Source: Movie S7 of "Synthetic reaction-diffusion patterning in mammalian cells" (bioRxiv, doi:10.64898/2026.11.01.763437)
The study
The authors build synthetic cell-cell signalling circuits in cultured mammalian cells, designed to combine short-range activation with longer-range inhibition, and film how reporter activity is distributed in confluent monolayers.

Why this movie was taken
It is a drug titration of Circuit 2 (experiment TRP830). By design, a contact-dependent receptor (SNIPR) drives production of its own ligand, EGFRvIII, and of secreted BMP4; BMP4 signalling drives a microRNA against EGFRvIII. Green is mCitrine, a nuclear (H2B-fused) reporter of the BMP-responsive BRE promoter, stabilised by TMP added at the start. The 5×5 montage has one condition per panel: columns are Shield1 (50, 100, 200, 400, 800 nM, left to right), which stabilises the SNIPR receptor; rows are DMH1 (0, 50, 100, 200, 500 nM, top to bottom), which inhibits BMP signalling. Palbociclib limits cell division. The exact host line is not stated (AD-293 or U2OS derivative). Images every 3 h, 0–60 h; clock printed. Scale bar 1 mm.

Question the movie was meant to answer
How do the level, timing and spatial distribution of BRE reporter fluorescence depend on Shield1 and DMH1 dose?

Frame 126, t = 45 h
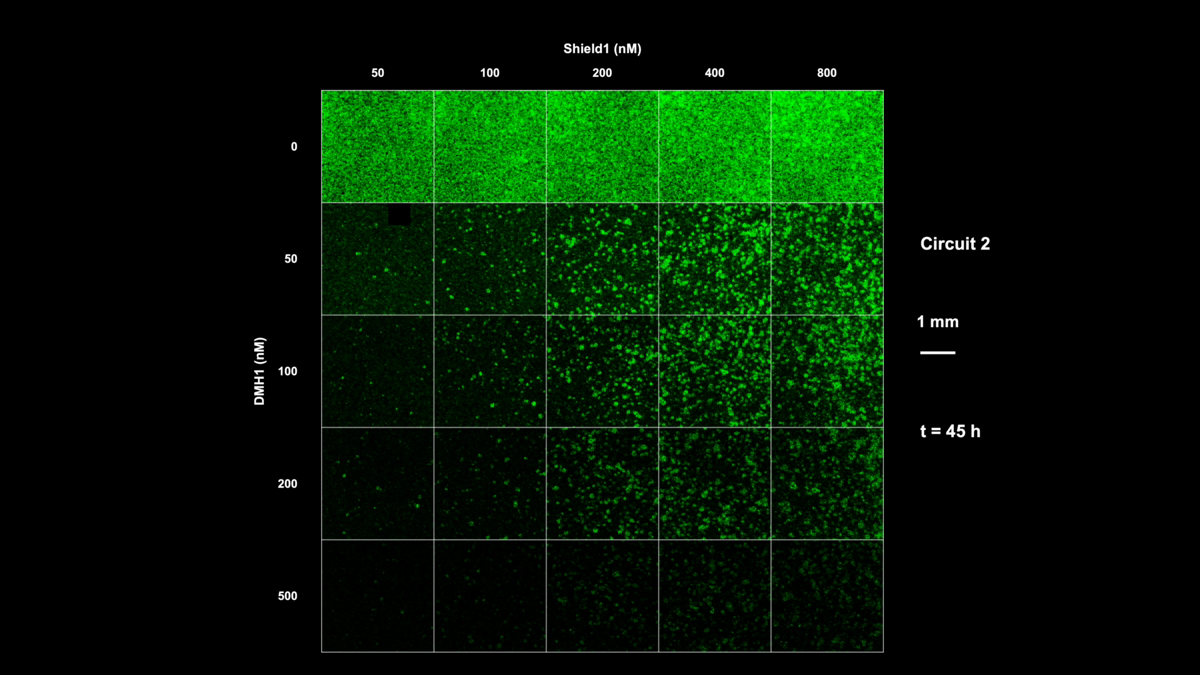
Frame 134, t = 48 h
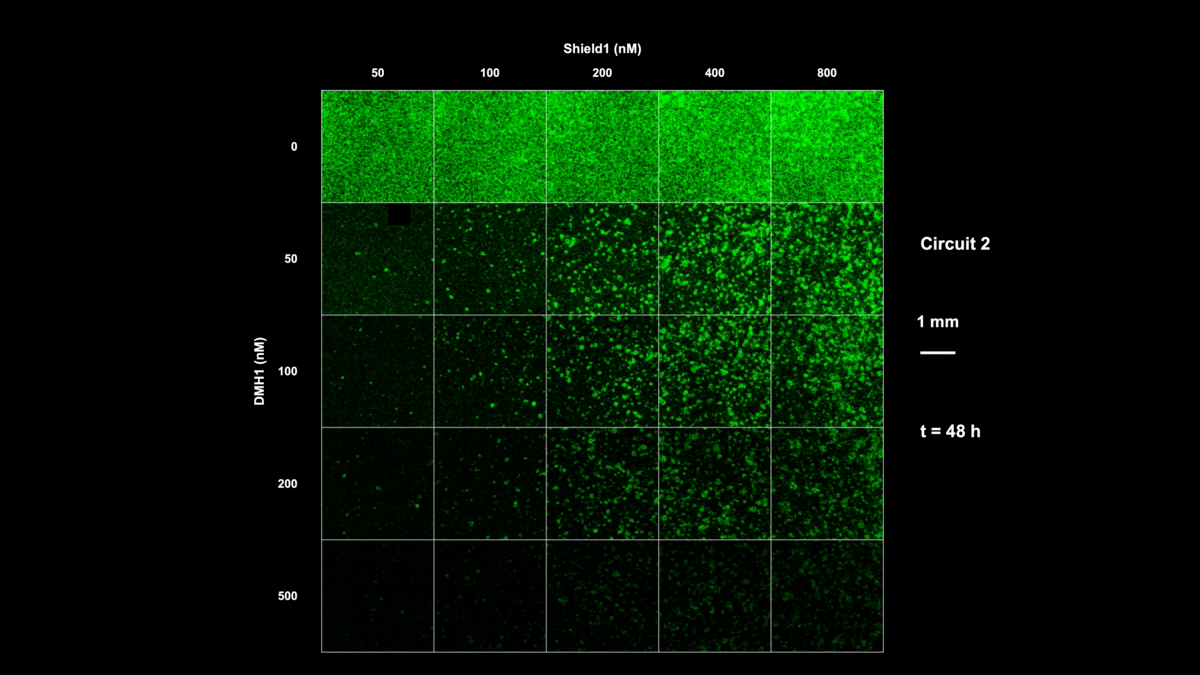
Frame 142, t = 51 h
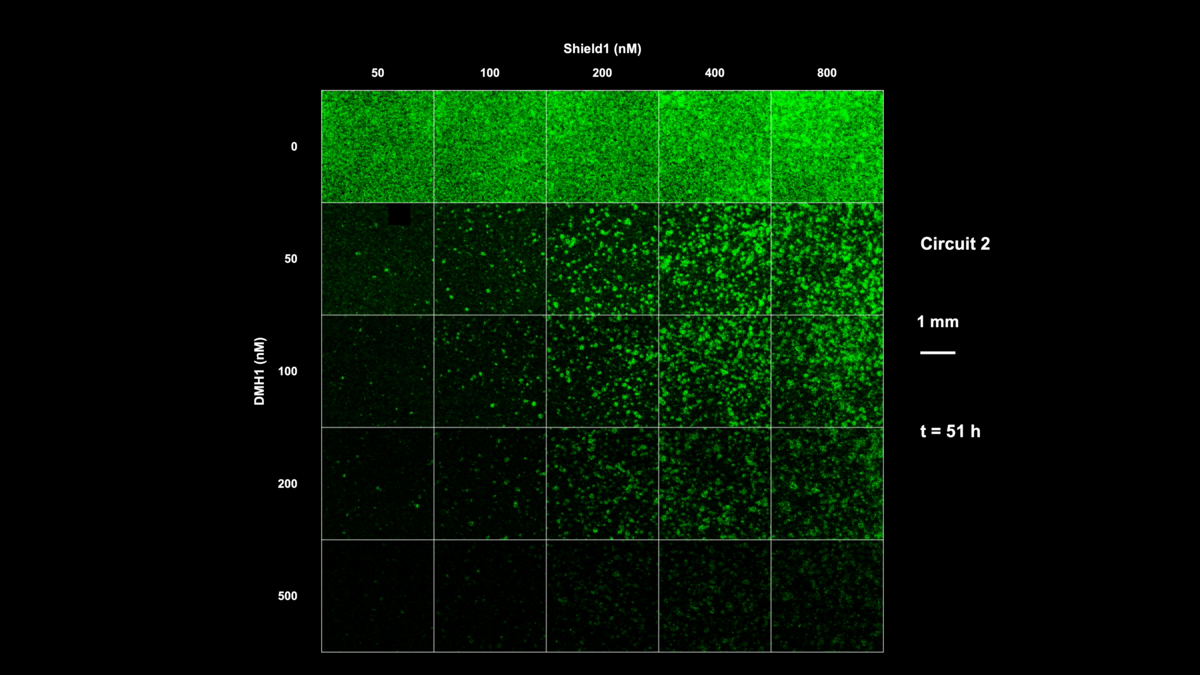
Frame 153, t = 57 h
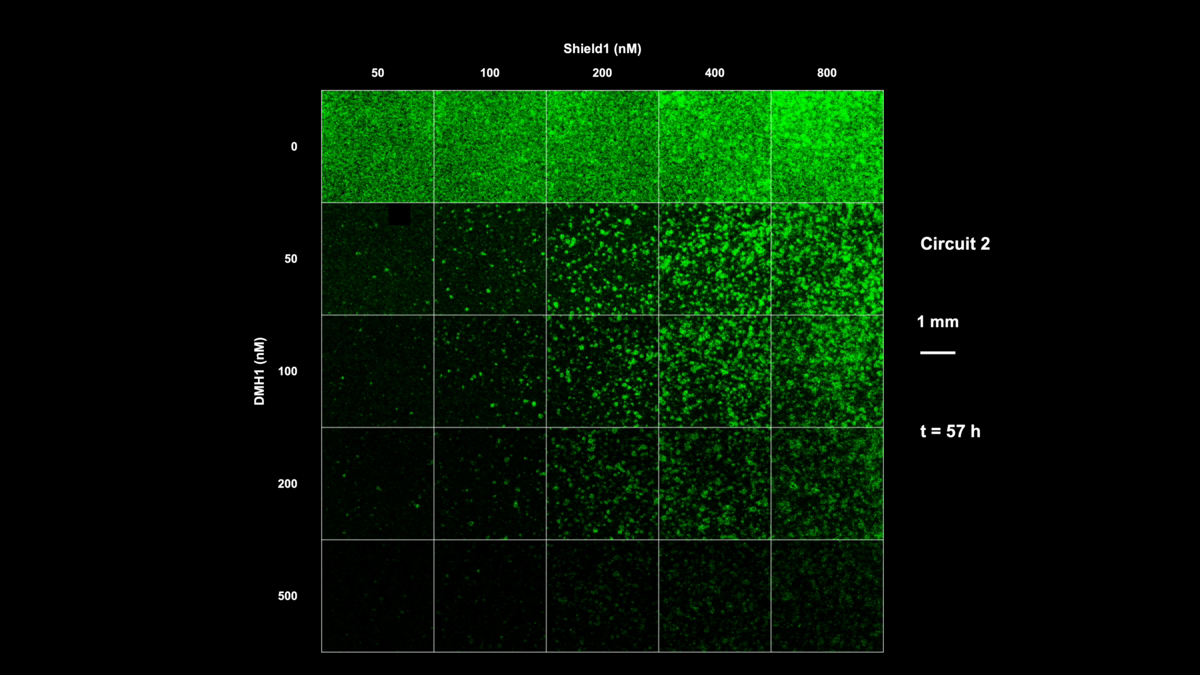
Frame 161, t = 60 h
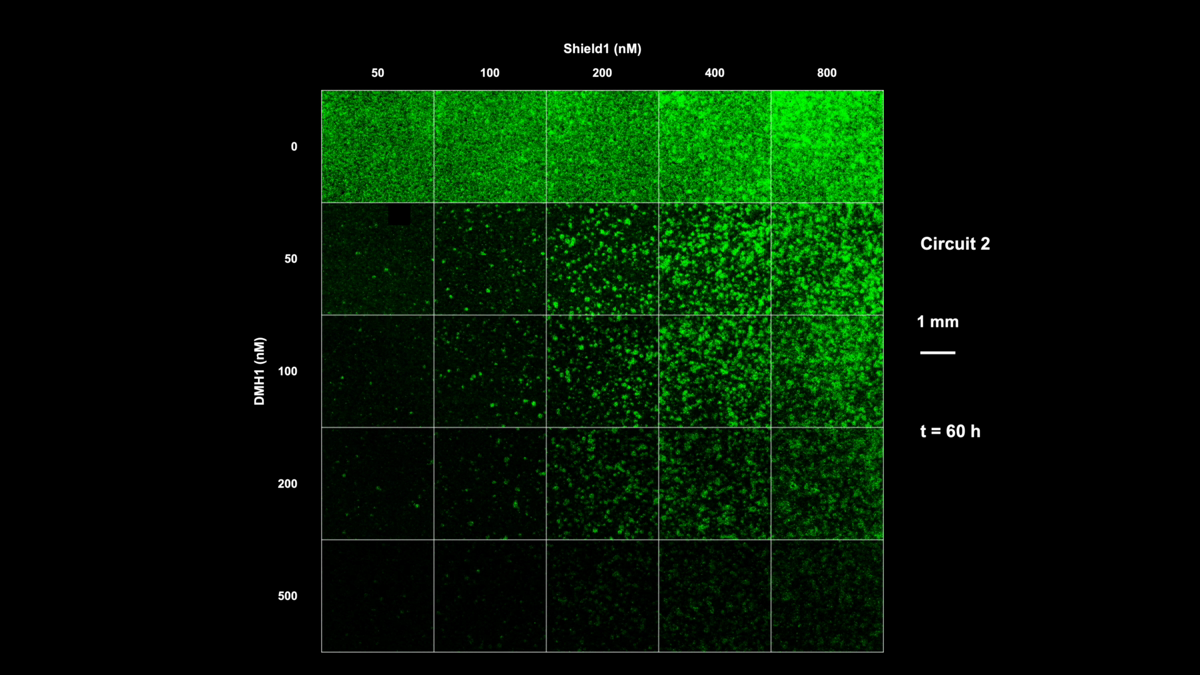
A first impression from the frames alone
A second, well-wide phase of BMP response fills the gaps after ignition has tapered. Seen: foci ignite mostly at 18-24 h and few new ones appear by 39 h, yet at 800 nM Shield1 the space between foci fills from about 45 h, with one of the fastest late steps at 57-60 h. The notes found gap cells gaining as much as focus flanks and focus centres gaining least. Foci at 200 nM Shield1 stay put over the same hours. Inference: the first phase is local SNIPR ignition. The second may be circuit-made BMP4 pooling until it outcompetes DMH1 in cells that are not SNIPR-active, or scattered late ignition. A shared-pool threshold would mean the diffusible inhibitor reports across the well without confining the foci. Small centre gains could also reflect a saturated display or promoter.

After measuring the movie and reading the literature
Gaps between BMP foci fill late, panel-wide
At the highest dose of the drug that stabilises the synthetic receptor, cells between the bright BMP-response spots change little for about 40 hours and then brighten across the whole imaged area, faster each step until the movie ends, after the spots themselves have slowed; the cause was not tested.

What makes the gaps fill was not tested and cannot be tested here: this movie shows only the BMP reporter, so it tells who senses BMP, not who makes it, and no medium was exchanged.

What is seen is clear in 3 of 3 wells at 800 nM Shield1 with 50-200 nM DMH1. Spots appear mainly at 21-33 h, later than the first reader said; fewer appear afterwards, though 120 of 509 counted foci are first seen after 39 h. Spot brightening drops from about 13 to 4-5 grey levels per 3 h at 50 and 100 nM DMH1. Cells more than 60 um from any spot go the other way: at 100 nM DMH1 their gain climbs from 1.3 per step at 33-36 h to 9.0 at 57-60 h, still accelerating at the end. There is no sharp start at 45 h.

The late gain is not a spreading rim: at 54-60 h it changes little from spot edges to over 200 um away in the two panels whose profiles were read. Some 86-94% of gap pixels and 74 of 74 tiles gain. It is uneven, and brighter tiles gain more (r 0.59-0.83), so 'panel-wide' is fair and 'uniform' is not. It is weaker at 400 nM and absent at 50-200 nM Shield1, which excludes DMH1 decay or global drift. Display saturation does not explain slow cores at 200 nM DMH1.

Secreted BMP4 building up in a closed well is the simplest explanation, at about even odds. Evidence against it: 400 and 800 nM wells have similar spot area and brightness at 45 h yet differ more than twofold in later gap gain; the tile correlation; and Movie S6, the one Circuit 2 film with both reporters, does not repeat the effect (0 of 1). There the late BMP gain is strongest near UAS-positive cells, while the UAS floor rises everywhere, perhaps as background. Weak receptor activity in the gap cells is the main rival. DMH1 changes the size but not visibly the timing (a weak test), which does not favour BMP4 'outcompeting' it.

The paper neither describes nor plots this phase in what was read. Its Discussion does say that secreted factors accumulate in closed culture and flatten patterns; Fig. 5D and S13 show filled BMP signal at high Shield1. Delayed dish-wide responses to secreted pools are known (PMC10154202). What is added is timing, dose limit and spatial form, from one well per dose in compressed video. Medium replacement at 42 h with UAS imaged alongside would decide.

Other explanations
1. Diffuse weak SNIPR activity in gap cells at high Shield1 (30%). FOR: explains Shield1 dependence at equal focus area; in Movie S6 the UAS-channel floor rose everywhere (28-um-smoothed median 8 at 36 h to 40 at 60 h). AGAINST: that floor looks grey and not clearly nuclear, so may be background, and BRE there hardly rose. Untested in Movie S7, which has no UAS channel.
2. Scattered late ignition below resolution (15%). FOR: 120 of 509 counted foci are first seen after 39 h; gap gains vary (std 12-25 on means 13-25) and correlate over 1-3 pixels, a range partly set by resampling and video blur. AGAINST: 86-94% of gap pixels gain, even the 5th percentile of gap gain is only -1 to -8, and the floor itself rises.
3. Optical haze as the main cause (under 5%). AGAINST: gap-pixel spread grows with the mean (20.5 to 29.5 at DMH1 100); pure haze would not do this. Haze may contribute.
4. Rim spreading from foci (under 3%): flat distance profiles in the two panels read; DMH1 200 rests on rho -0.06. Movie S6 does look near-source.
5. DMH1 decay, TMP build-up, global drift (under 3%): would lift gaps at every Shield1 dose; 50-200 nM do not rise.
6. Plate position or seeding: one well per condition, so not excluded as a contributor.
7. Saturation: display excluded at DMH1 200; promoter saturation in foci remains possible.

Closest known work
Nearest: PMC10154202 (opened in passages): differentiating ES cells secrete factors that need about 2 days to accumulate, act over millimetres and decide the fate of a whole dish above a density threshold, shown by medium transfer and liquid height. Same: delayed dish-wide response to a secreted pool. Differs: natural factors and survival; and there the pool was tested, here not. PMC13232235 (opened in passages): same architecture, juxtacrine activation with diffusible inhibitor; domains arrest where inhibitor accumulates at the boundary; no late field-wide inhibitor report in the passages seen. PMC6303393 (opened in passages): Nodal-Lefty circuit in HEK cells; free diffusion in medium would be too fast for a distribution without trapping. PMC5155150 (search listing only): bulk cell density sets paracrine environment. Left as new: the timing, Shield1 dependence and distance-independent form of the late BRE rise in three wells.

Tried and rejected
Rim advance (flat profiles in two panels). Local focus density (rho at most 0.17); but coarse tile brightness does correlate with floor gain (r 0.59-0.83) and is kept as evidence against a fully mixed pool. Blur (texture stable at 0 DMH1). Display ceiling (DMH1 200). DMH1 loss or drift (low-Shield1 columns do not rise). Late ignition as the main cause: the counter sees the 21-33 h burst and far fewer per step later, though 120 of 509 are late. DMH1 dose delay: not seen. Movie S6 as a UAS+BRE test: did not repeat the effect; dose unstated, UAS floor ambiguous. Gap gain against early (9 h) BRE level: none (rho -0.03 to 0.03 at 800 nM). Movie S5 floors rise in some right-hand columns, another circuit, not used. Literature searches on late pattern loss through accumulation gave no direct match.

